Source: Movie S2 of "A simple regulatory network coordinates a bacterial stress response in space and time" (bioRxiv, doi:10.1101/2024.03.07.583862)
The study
The authors grow E. coli (AB1157 background, flhD deleted so cells do not swim out) in microfluidic 'mother machine' trenches with constant medium flow, add hydrogen peroxide (H2O2), and follow fluorescent promoter reporters for 31 genes linked to the OxyR regulon in single cells.

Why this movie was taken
It shows one reporter, PfhuF (fhuF encodes a ferric iron reductase), carried on a plasmid. Grey-level brightness reports the amount of fluorescent protein made from this promoter; the legend calls it CFP, though the methods suggest GFPmut2. Single panel: each vertical column is one trench holding a line of cells. Medium enters at a trench's open end; the 'mother cell' sits at the closed end and 'frontier cells' nearest the open end. The ends are not labelled in the frames. 100 µM H2O2 is supplied continuously from time 0. One image every 3 min, printed clock from -105 to 390 min. Scale bar 10 µm.

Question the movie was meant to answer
Does PfhuF reporter brightness change over time before and during H2O2 treatment, and how does it compare between cells at different positions along a trench?

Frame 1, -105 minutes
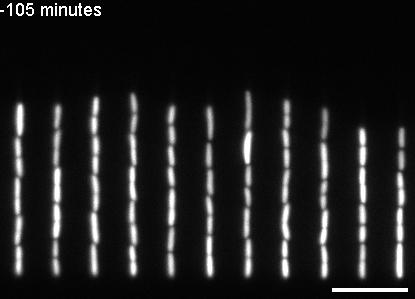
Each trench holds a line of growing E. coli. As cells divide, the mother cell stays at the closed end while its descendants are pushed toward the open end and washed away. The rows line up at one end and finish unevenly at the other, so the even end is probably the closed one.

The PfhuF reporter reads out a promoter that links iron supply to oxidative stress. In earlier work, iron-loaded Fur represses fhuF when iron is plentiful, and OxyR oxidized by H2O2 also represses it. Peroxide could therefore lower expression through OxyR, or raise it by disturbing Fur's iron. Because fluorescent protein is usually stable, shutting off the promoter would dim cells only as growth dilutes the protein. Cells also break down H2O2, so frontier cells may shield those deeper in the trench, and position could matter.

At 105 minutes before peroxide, the promoter has clearly been active, since every visible cell carries reporter. Levels vary even between neighbours, perhaps through plasmid copy number or bursts of expression, and several cells at the uneven end are dimmer than those deeper in. Pinched, paired cells suggest ongoing division. This unstressed pattern is the baseline, so any positional difference already present cannot be credited to H2O2.

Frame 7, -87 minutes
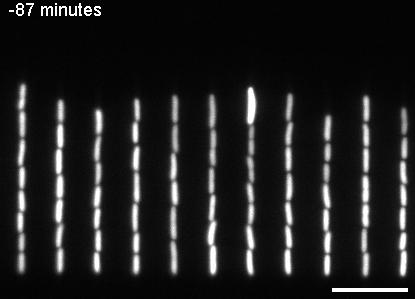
The cells are still in unstressed growth, and the way they leave shows that the uneven end is the open end. Outermost cells disappear there between images, including the dim one beyond the very bright cell, while the cells behind keep moving outward. The line between that bright cell and the closed end lengthens by roughly a third in 18 minutes, implying a doubling time near 45 minutes. In the trench farthest along the row, a long mother cell divides, and both daughters keep similarly high PfhuF reporter, as expected if division shares out existing protein without changing its concentration.

The very bright cell is carried to the open end without visibly dividing or dimming, so being at the mouth does not by itself make a cell dim. Its excess reporter is probably cell-specific, perhaps from high plasmid copy number or slower dilution. Other outermost cells are often dimmer, but no trench-wide shift in reporter stands out from the cell-to-cell variation.

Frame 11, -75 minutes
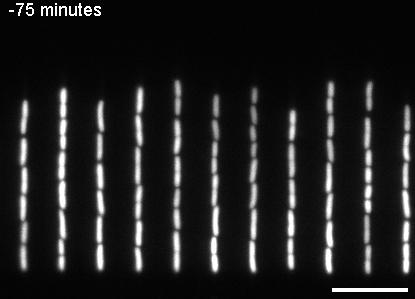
Before peroxide, the trenches are still in steady growth, and differences in reporter follow both lineage and position. In one trench, a dim cell moves up to become outermost and divides into two equally dim daughters, while the cells behind it stay brighter. In the second-to-last trench, two adjacent cells, probably sisters, divide close together into four short, similarly bright cells, while the mother cell and its neighbour stay dimmer. Related cells are probably inheriting reporter protein and plasmid together, which would keep brightness similar for at least a generation.

The exceptionally bright cell is washed out within one image of the last note, and the cells behind it remain comparatively dim, so its excess ran in no visible relatives. Position has a weaker but general effect: in eight of eleven trenches the inner cells are at least 10% brighter than those at the mouth, with an average ratio near 1.3. The first, second and fourth trenches are nearly flat or dimmest at the closed end. An unstressed inside-bright bias is therefore already forming, though not in every trench, while the overall PfhuF level is about unchanged.

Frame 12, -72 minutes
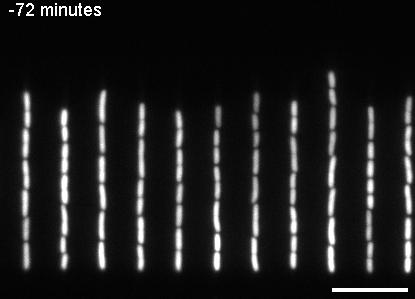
The E. coli are still in steady unstressed growth, and over these three minutes the trenches mainly trade cells at the open end. In the five trenches that lose nothing, the lines lengthen by about 5–6%, giving a doubling time near 40 minutes, close to the earlier estimate. Six trenches shed outermost cells. In three of them, two joined or abutting short cells leave within one interval, probably sisters carried off together by the flow.

This turnover alone can reset brightness at the mouth. Where a dim pair is flushed out of the fifth trench, brighter cells take their place, whereas in the next two trenches dim cells replace dim cells. Reporter level at the mouth therefore depends partly on which lineage is arriving. In the second-to-last trench, the dim mother cell pinches into two similarly dim halves, again as expected if division shares protein without changing its concentration. PfhuF output shows no general change.

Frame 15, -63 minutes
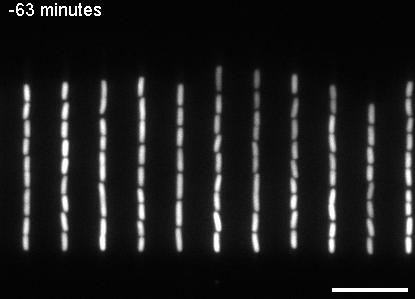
The E. coli remain in steady unstressed growth, and dividing cells keep pushing older lineages out of the open ends. Only the sixth trench keeps all its cells. Its line lengthens by about 13% in nine minutes, giving a doubling time near 50 minutes, so 40–50 minutes is a safer range than the last estimate alone. There a long bright cell divides into two bright daughters, while the dim outermost cell keeps growing and starts to pinch, so low reporter does not mean it has stopped growing.

The second-to-last trench again shows reporter travelling with lineage. Its outer pair washes away, bringing the four brighter related cells to the mouth, while a long dim cell behind them divides into two similarly dim daughters. In the ninth trench, a dim cell is still outermost after its outer neighbours leave. The slight field-wide dimming in the latest image is too fast for growth dilution and may be imaging flicker, so PfhuF shows no clear regulatory shift.

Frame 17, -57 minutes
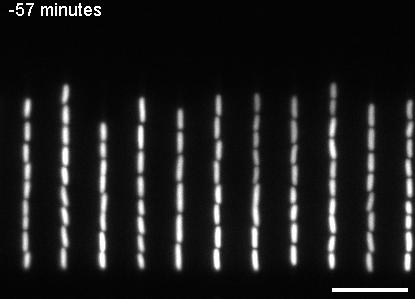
The E. coli are still in steady unstressed growth. The three trenches that lose no cells (second, ninth and tenth) lengthen by roughly 10–12% in six minutes, giving a doubling time near 40 minutes, around the fast end of the earlier range. The other eight shed cells at the open end.

The dim outermost cell of the ninth trench finishes dividing into two similarly dim daughters, while brighter cells remain behind. Low PfhuF reporter is therefore compatible with division, and it is again shared without a change in concentration. Washout pushes the mouth both ways: the sixth trench loses its dim outermost cell, which was starting to pinch, and brighter cells take over, whereas the eighth loses a brighter cell and a dimmer one becomes outermost.

Many cells brighten within three minutes, undoing the earlier dimming just as the field of view shifts. This supports imaging flicker, because stable protein would not accumulate and dilute that fast. PfhuF still shows no regulatory shift.

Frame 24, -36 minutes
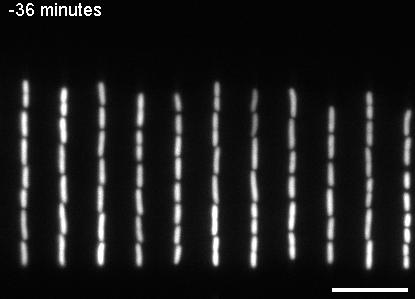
The E. coli are still in unstressed growth at 36 minutes before peroxide, and one mother cell shows that low reporter is not a fixed lineage trait. The second-to-last trench's mother cell, a daughter of the earlier dim mother, lengthens by about half without dividing and brightens over several images, while outer cells in its trench stay greyer. Its reporter synthesis has probably outpaced dilution, through a promoter burst or a rise in plasmid copy number.

In the last trench, the mother and its neighbour divide into four short, similarly bright cells. Washout keeps replacing lineages at the mouth. The fourth trench's long, bright outermost cell slips out, tilting once free of the walls, and is swept away. The ninth trench loses its dim pair, and the seventh loses most of its dim outer cells, leaving two with brighter cells behind.

PfhuF has nevertheless drifted without any peroxide. The average cell is now about 9% dimmer than at the start, most of it lost by -57 minutes, while growth stays at a doubling time near 40 minutes. Outer cells have lost most, and tracked cells dim as they are carried outward while inner ones hold steady, so unstressed cells near the mouth probably already make less reporter.

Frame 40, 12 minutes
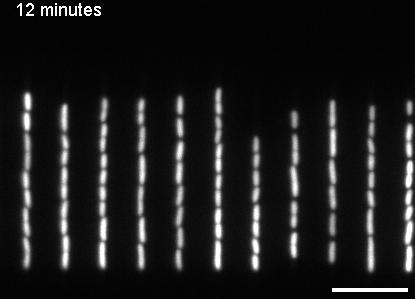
Twelve minutes into peroxide, the E. coli have slowed but not stopped growing, and the slowdown is greatest near the mouth. Inner cells lengthen with a doubling time near 50 minutes for the first six minutes, against about 41 before, then recover, while cells in the outer third take well over an hour. In the seventh trench, the eight cells nearest the closed end lengthen together by only about 10% between 3 and 12 minutes, where their earlier pace would give 16%. Damage from incoming H2O2 probably falls hardest on cells that nothing shields; in earlier work at this dose, interior cells slowed briefly while the outermost stalled (PMC10935545).

Average PfhuF reporter is still at its pre-treatment level. Even if OxyR had already shut off fhuF, stable protein would have had little time to dilute, and slower growth delays dilution further.

A fairly bright cell in the seventh trench nearly doubles in length without dividing from 36 minutes before peroxide to 3 minutes after, dimming as it grows. It is then swept out, leaving the line short; its elongation began before treatment and need not reflect peroxide.

Inner cells outshine mouth cells in eight of eleven trenches, much as before peroxide. The ninth is the clearest exception, with its two innermost cells dimmer than those further out.

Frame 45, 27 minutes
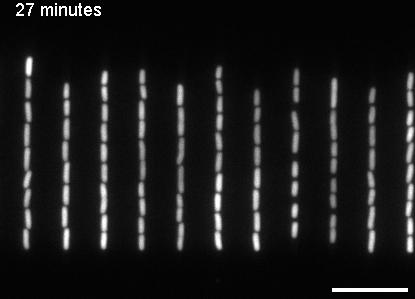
The E. coli keep growing and dividing in peroxide, and PfhuF reporter starts to fall. Average brightness is level until about 12 minutes, then declines in each image to roughly 9% lower by 24 minutes. An extra drop in the latest image is partly an imaging change, but the decline before it is steady. Inner cells lose about 2% per image, less than growth alone would dilute, whereas cells in the outer two-thirds fade about as fast as dilution would, as if synthesis had nearly stopped. OxyR repression of fhuF, strongest where H2O2 enters, is the likeliest cause.

Growth recovers from the inside. Inner cells are back to a doubling time near 42 minutes, while those in the outer third still need over an hour. In the seventh trench, the same eight cells lengthen together by about 20% in 15 minutes; the outer four lose roughly 30% of their reporter, part of it the imaging change. The first trench's mother divides, as do the ninth trench's two dim innermost cells, leaving four similarly dim cells.

In the first trench, a very bright cell remains at the mouth and barely fades while growing only about 10% in 12 minutes, so slow growth can preserve old protein there.

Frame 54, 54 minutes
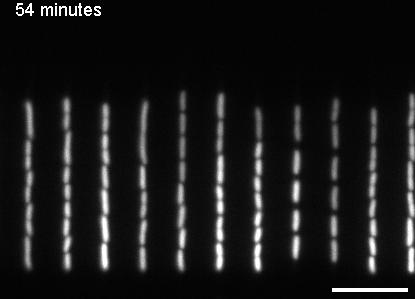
After 54 minutes of peroxide, average PfhuF reporter has settled about 15% below its level at time 0, so the greying at 27 minutes was mostly a real fall. The loss now differs with depth: inner cells are back within about 7% of their earlier brightness, while cells near the mouth are about a quarter dimmer. Inner cells outshine mouth cells in ten of eleven trenches, and the average ratio rises from about 1.4 at time 0 to 1.7. Peroxide has thus steepened a bias that was already present. Partial recovery inside and continued loss outside fit outer cells consuming H2O2 and relieving OxyR repression deeper in.

The deep cells are still making reporter. In the seventh trench the four innermost cells become eight, and their combined length rises about 55%, giving a doubling time near 40 minutes. Without new synthesis, stable reporter would dilute to roughly two-thirds, yet these cells remain bright, as do the growing inner cells of the sixth and eighth trenches.

Lineage still contributes, because some dim outer cells were dim earlier. In the ninth trench, however, four similarly dim cells lengthen by about half, and the inner two end brighter than the outer two, while the brighter mouth cell washes out.

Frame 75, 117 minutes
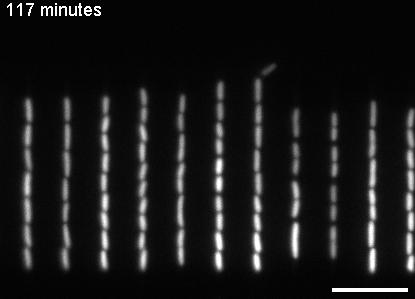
The E. coli keep the steeper inside-bright PfhuF gradient, and position is a better explanation than ancestry. In the seventh trench, growth at the earlier rate means that nearly all cells present at 117 minutes descend from about the innermost four at 54 minutes, which were similarly bright. Those still at the closed end stay bright, while those carried outward are greyer. The eighth and tenth trenches show the same order. Outer cells probably meet more H2O2, so oxidized OxyR would repress fhuF while growth dilutes their protein.

A pale cell tilts in the eighth trench's mouth from 84 to 99 minutes and jams it. The growing line behind is pressed inward, closing the dark spaces between its cells, which reopen when the cell slips free by 102 minutes. It then hangs outside the seventh trench, so the palest cell at that mouth at 117 minutes is a stray and not part of the seventh trench's own line.

Lineage still matters: the sixth trench's brightest pair sits midway. The ninth's innermost cells fall below those further out by 105 minutes, so their brightness at 54 minutes was not lasting peroxide relief.

Growth continues near a 41-minute doubling time. The fourth trench's outermost cell elongates by about a third without visibly dividing before washing out, perhaps through peroxide-induced DNA damage, though long cells also occurred before treatment.

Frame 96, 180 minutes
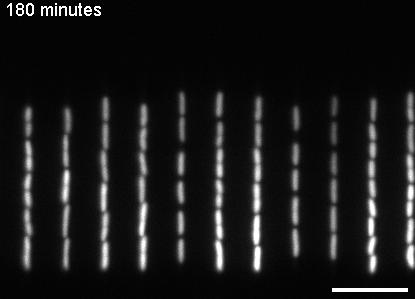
The E. coli hold a lasting gradient in PfhuF output, with synthesis sustained deep in the trench and reporter falling as cells are carried outward. After three hours at a doubling time near 41 minutes, just over four doublings would leave about a twentieth of the original stable protein. The bright inner cells must therefore still be making it. All eleven trenches are now brighter inside than at the mouth.

Two lineages support position over ancestry. In the fourth trench, the mother brightens by 129–147 minutes, then divides into two bright daughters, while the cells beyond are greyer. In the ninth, growth implies that nearly all current cells descend from its dim innermost few, yet the inner ones now outshine those at the mouth. Outer cells probably shield inner ones by consuming H2O2, limiting OxyR repression there; in earlier work such shielding needed active scavenging, since cells lacking OxyR or chemically fixed gave none (PMC10935545).

Cell-specific variation persists. The sixth trench's bright pair moves outward, with one still bright near the mouth before washout. The eighth's very bright mother divides and its descendants fade, so its order at 117 minutes was partly transient. The second trench's brightest cell sits midway.

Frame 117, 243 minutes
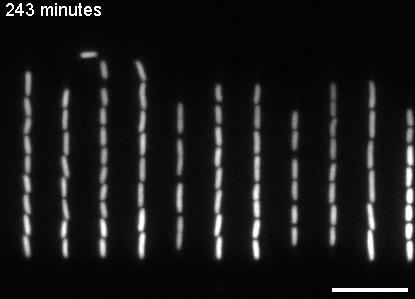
The PfhuF gradient persists after four hours of peroxide in every trench, clearest in the sixth, seventh and ninth to eleventh, where inner cells are about 1.6–2 times as bright as those at the mouth. Growth still supports continued synthesis. The tenth trench's two innermost cells lengthen by about 20% in 12 minutes, a doubling time near 40–45 minutes, so only about 2% of pre-treatment protein should remain. Mouth cells left the interior only a generation or two ago, so their reporter may be partly inherited and could understate OxyR repression there.

Ancestry still shapes the pattern. The eleventh trench's sharp bright-to-grey step moves outward from 231 to 243 minutes as the inner bright cells grow, so it follows related cells rather than marking a fixed peroxide boundary. The second trench's bright midway cell no longer stands out by 201 minutes, and that trench ends with one of the weakest gradients.

A long cell in the ninth trench is replaced by shorter ones, consistent with delayed division. From 210 to 231 minutes, a cell lies across the fourth trench's mouth, probably slowing washout. By 234 minutes a similar cell, probably the same one carried along by the flow, lies outside the second and third trenches.

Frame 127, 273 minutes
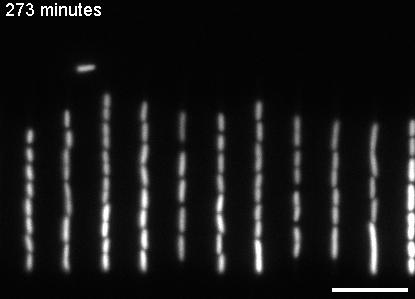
The gradient in PfhuF output is kept up by continuous turnover: inner cells keep making reporter, and their descendants fade as growth pushes them outward. In the eleventh trench, the bright zone stays about equally deep over 30 minutes despite growth, so cells crossing its edge have probably dimmed. This gives position more weight than the step's outward movement up to 243 minutes suggested. The third trench's gradient steepens, with four bright inner cells now below greyer ones.

Individual cells still diverge. The tenth trench's mother lengthens about 70% without dividing and stays bright (doubling near 40 minutes), while its initially bright neighbour divides and its daughters grey. The seventh shows a similar contrast, but the sixth reverses it. Plasmid copy number or promoter bursts probably add to any local H2O2 difference.

The cell stuck outside the second and third trenches lengthens only 10–15%, where a trench cell would lengthen by about two-thirds, and keeps its reporter. Exposure to unshielded peroxide may slow its growth, and slow growth would limit dilution, so its brightness need not mean active fhuF.

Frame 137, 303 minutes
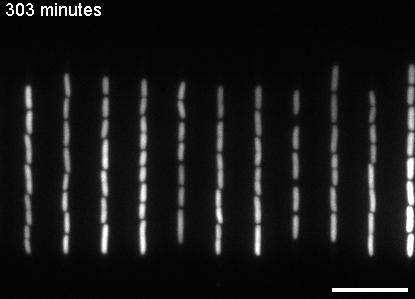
The inside-bright PfhuF gradient persists in most trenches, but exceptions show that reporter still depends on ancestry. The tenth trench's long mother grows about 75% in 30 minutes (doubling near 37 minutes) and produces four cells by 303 minutes. All remain brighter than the cells beyond, although apparently dimmer than the mother was, and they now fill over half the line. This looks like inherited protein moving outward faster than dilution can fade it.

In the seventh trench, the bright mother divides by 282 minutes. The outer daughter then greys while the inner stays bright, fitting better OxyR relief inside, but with sisters this close, unequal plasmid inheritance is also possible.

The first and fifth trenches run in reverse. The first's two innermost cells grow and divide but become dimmer than those outside. In the fifth, two brighter middle cells divide into four and reach the mouth, above greyer inner cells. Shielding alone therefore cannot set fhuF output.

The cell stuck outside the second and third trenches is swept away by 276 minutes.

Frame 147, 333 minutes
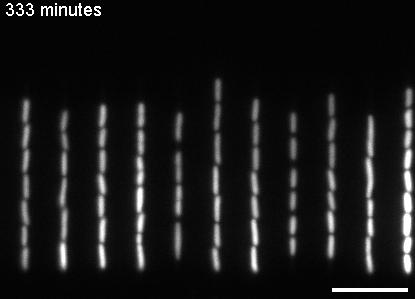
The E. coli keep an inside-bright PfhuF gradient in several trenches, but inheritance can reshape it within a generation. In the tenth trench, the four bright related cells displace every greyer cell. The outer two lengthen about 75% without dividing and reach the mouth only modestly dimmer. This nearly erases the gradient, so brightness at the mouth need not mean active fhuF there.

Neighbours that grow alike can still diverge in reporter. In the second trench, the mother and the next cell each lengthen by roughly 45–50%, yet the mother brightens by over 10% while its neighbour greys. Dilution is similar in both, so the mother must be making more reporter, through relief of OxyR repression, a promoter burst or more plasmids. Slow growth does not by itself brighten a cell: the fifth trench's mother lengthens only about 10% yet stays dim, implying weak synthesis, perhaps from few plasmids.

The reversed patterns at 303 minutes weaken. Brighter outer cells wash out or fade as they grow, leaving the first trench fairly even. In the fifth, the cell next to the mother brightens as it grows and divides, and its daughters outshine the cells beyond. The ninth's two innermost cells divide into four, which outshine the cells beyond, as local relief of OxyR repression would predict.

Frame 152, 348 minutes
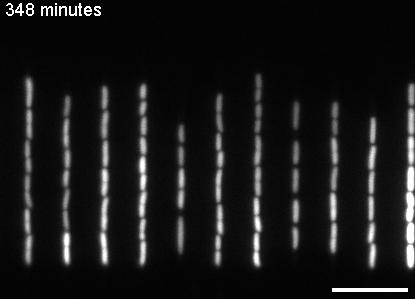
The E. coli keep growing and sustaining the inside-bright PfhuF gradient, and the seventh trench shows that slow growth is not needed to maintain it. Its two innermost cells lengthen by about a third and divide into four bright cells. The greyer cells just beyond lengthen at a similar rate, so unequal dilution cannot easily explain their difference. Higher synthesis inside is more likely, as shielding from H2O2 and weaker OxyR repression would predict.

Inheritance still blurs the pattern. The second trench's bright mother divides into two bright daughters beside two grey ones from its neighbour, while the fourth's brightest cell divides midway along the line.

The tenth trench's two long cells each divide by 342 minutes, so division was delayed, not lost. The outer pair then washes out.

The fifth trench's dim mother barely lengthens, although the two newly divided cells beside it grow about 30% and brighten. Dim reporter despite almost no dilution implies weak synthesis, perhaps in a damaged or ageing cell.

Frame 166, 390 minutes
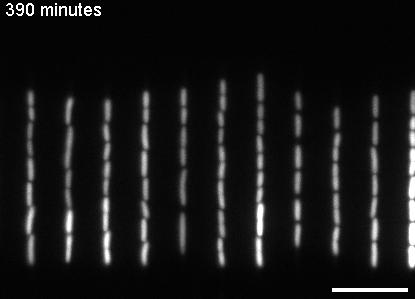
After six and a half hours of peroxide, the E. coli still grow and keep an inside-bright PfhuF gradient in most trenches, strongest in the seventh. In the seventh trench, the two innermost cells nearly double in length and stay bright, while the next two double, divide into four and grey. Dilution differs too little to explain this, so synthesis is probably higher inside, as shielding and weaker OxyR repression predict.

The second trench is less clear-cut. Its bright innermost pair lengthens about 60% while its grey neighbours nearly double, so slower dilution helps keep the pair bright. The fifth trench's mother barely lengthens and stays dim, and its formerly brighter neighbours grey as they grow, leaving that trench even. The fourth trench's brightest cells wash out, leaving only a slight gradient.

A milder inside-bright bias existed before peroxide. From 45 minutes onward the average ratio of inner to outer brightness is about 1.6, against 1.4 just before treatment, and it is higher in all eleven trenches, by only a little in the eleventh. Peroxide therefore appears to strengthen a positional bias on top of lineage variation, although H2O2 and OxyR were not measured here.

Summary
E. coli dividing in each trench push their descendants toward the open end, so a cell's PfhuF reporter combines current synthesis with protein and plasmid inherited from earlier positions. From -105 to 0 minutes the lines double in about 41 minutes. Brightness follows lineages, but inner cells already outshine outer ones on average (ratio about 1.2, rising to 1.4), and the mean drifts down by about 9%.

When peroxide arrives, growth slows, briefly inside and for over 20 minutes near the mouth, then recovers. Average reporter falls about 15% between 12 and 33 minutes and stays near that level, apart from modest swings, to 390 minutes. By 45–60 minutes inner cells have nearly recovered (about 7% down) while outer cells are about a quarter dimmer. The inner-to-outer ratio then averages about 1.6, although individual trenches flatten or reverse, as the first and fifth do at 303.

Pre-treatment protein would be diluted almost completely over this time, so inner brightness needs continued synthesis. Transcript data suggest that oxidized OxyR represses fhuF (PMC8115020), and in a similar device cells shield those behind them by scavenging H2O2 (PMC10935545). The pattern fits stronger repression in outer cells. That is inference: H2O2, OxyR and Fur's iron state were not measured.

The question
Yes on both counts, with limits. Before peroxide (-105 to 0), PfhuF drifts slowly down and an inside-bright bias builds in most trenches, but not the first. During treatment the mean drops by about 15% between 12 and 33 minutes and the gradient steepens by 45–60 minutes; from 45 minutes onward it exceeds its pre-treatment value in all eleven trenches, by only a little in the eleventh. At 180 to 273 minutes every trench is brighter inside; at 390 the seventh is clearest, while the fourth and fifth are fairly even. In a companion movie of a constitutive promoter (Prna1, Movie S3), brightness neither falls nor gains a gradient under the same treatment, so imaging or growth alone does not explain the change. PtrxC and PhemH (Movie S1), which peroxide induces, become brightest at the mouth, as expected if H2O2 is highest there. Inner cells at the top of the grey scale in the third, sixth, seventh and eleventh trenches make exact sizes uncertain, and without an untreated PfhuF trench the existing drift cannot be fully subtracted.

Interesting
1. The eleventh trench's inner cells are among the brightest before peroxide, dip by about 15% at 75–120 minutes, then climb to the top of the grey scale by 300 minutes, while the sixth trench's equally bright cells end dimmer. Rising plasmid copy number in one lineage is plausible (moderate confidence). A chromosomal PfhuF reporter, or a constitutive second colour on the plasmid, would test it.

2. The innermost visible cell pulls away from the closed end in the eighth trench from about -75 minutes and the ninth from about -50, before any peroxide, and in the fifth from about 100, leaving dark space up to 2–2.5 µm. The eighth's space shrinks to about 0.5 µm while a cell jams its mouth (84–99 minutes) and reopens on release, so it is compressible or empty. That argues against a rigid dead mother, but a plasmid-free cell or soft debris remains possible (low confidence). Phase contrast or a membrane stain would tell.

3. The fifth trench's innermost visible cell lengthens only about 20% from 303 to 390 minutes and stays dim while its neighbours divide. Weak synthesis is fairly certain; damage or ageing is a guess. Viability dye, a DNA-damage reporter and a peroxide-free recovery would separate these.

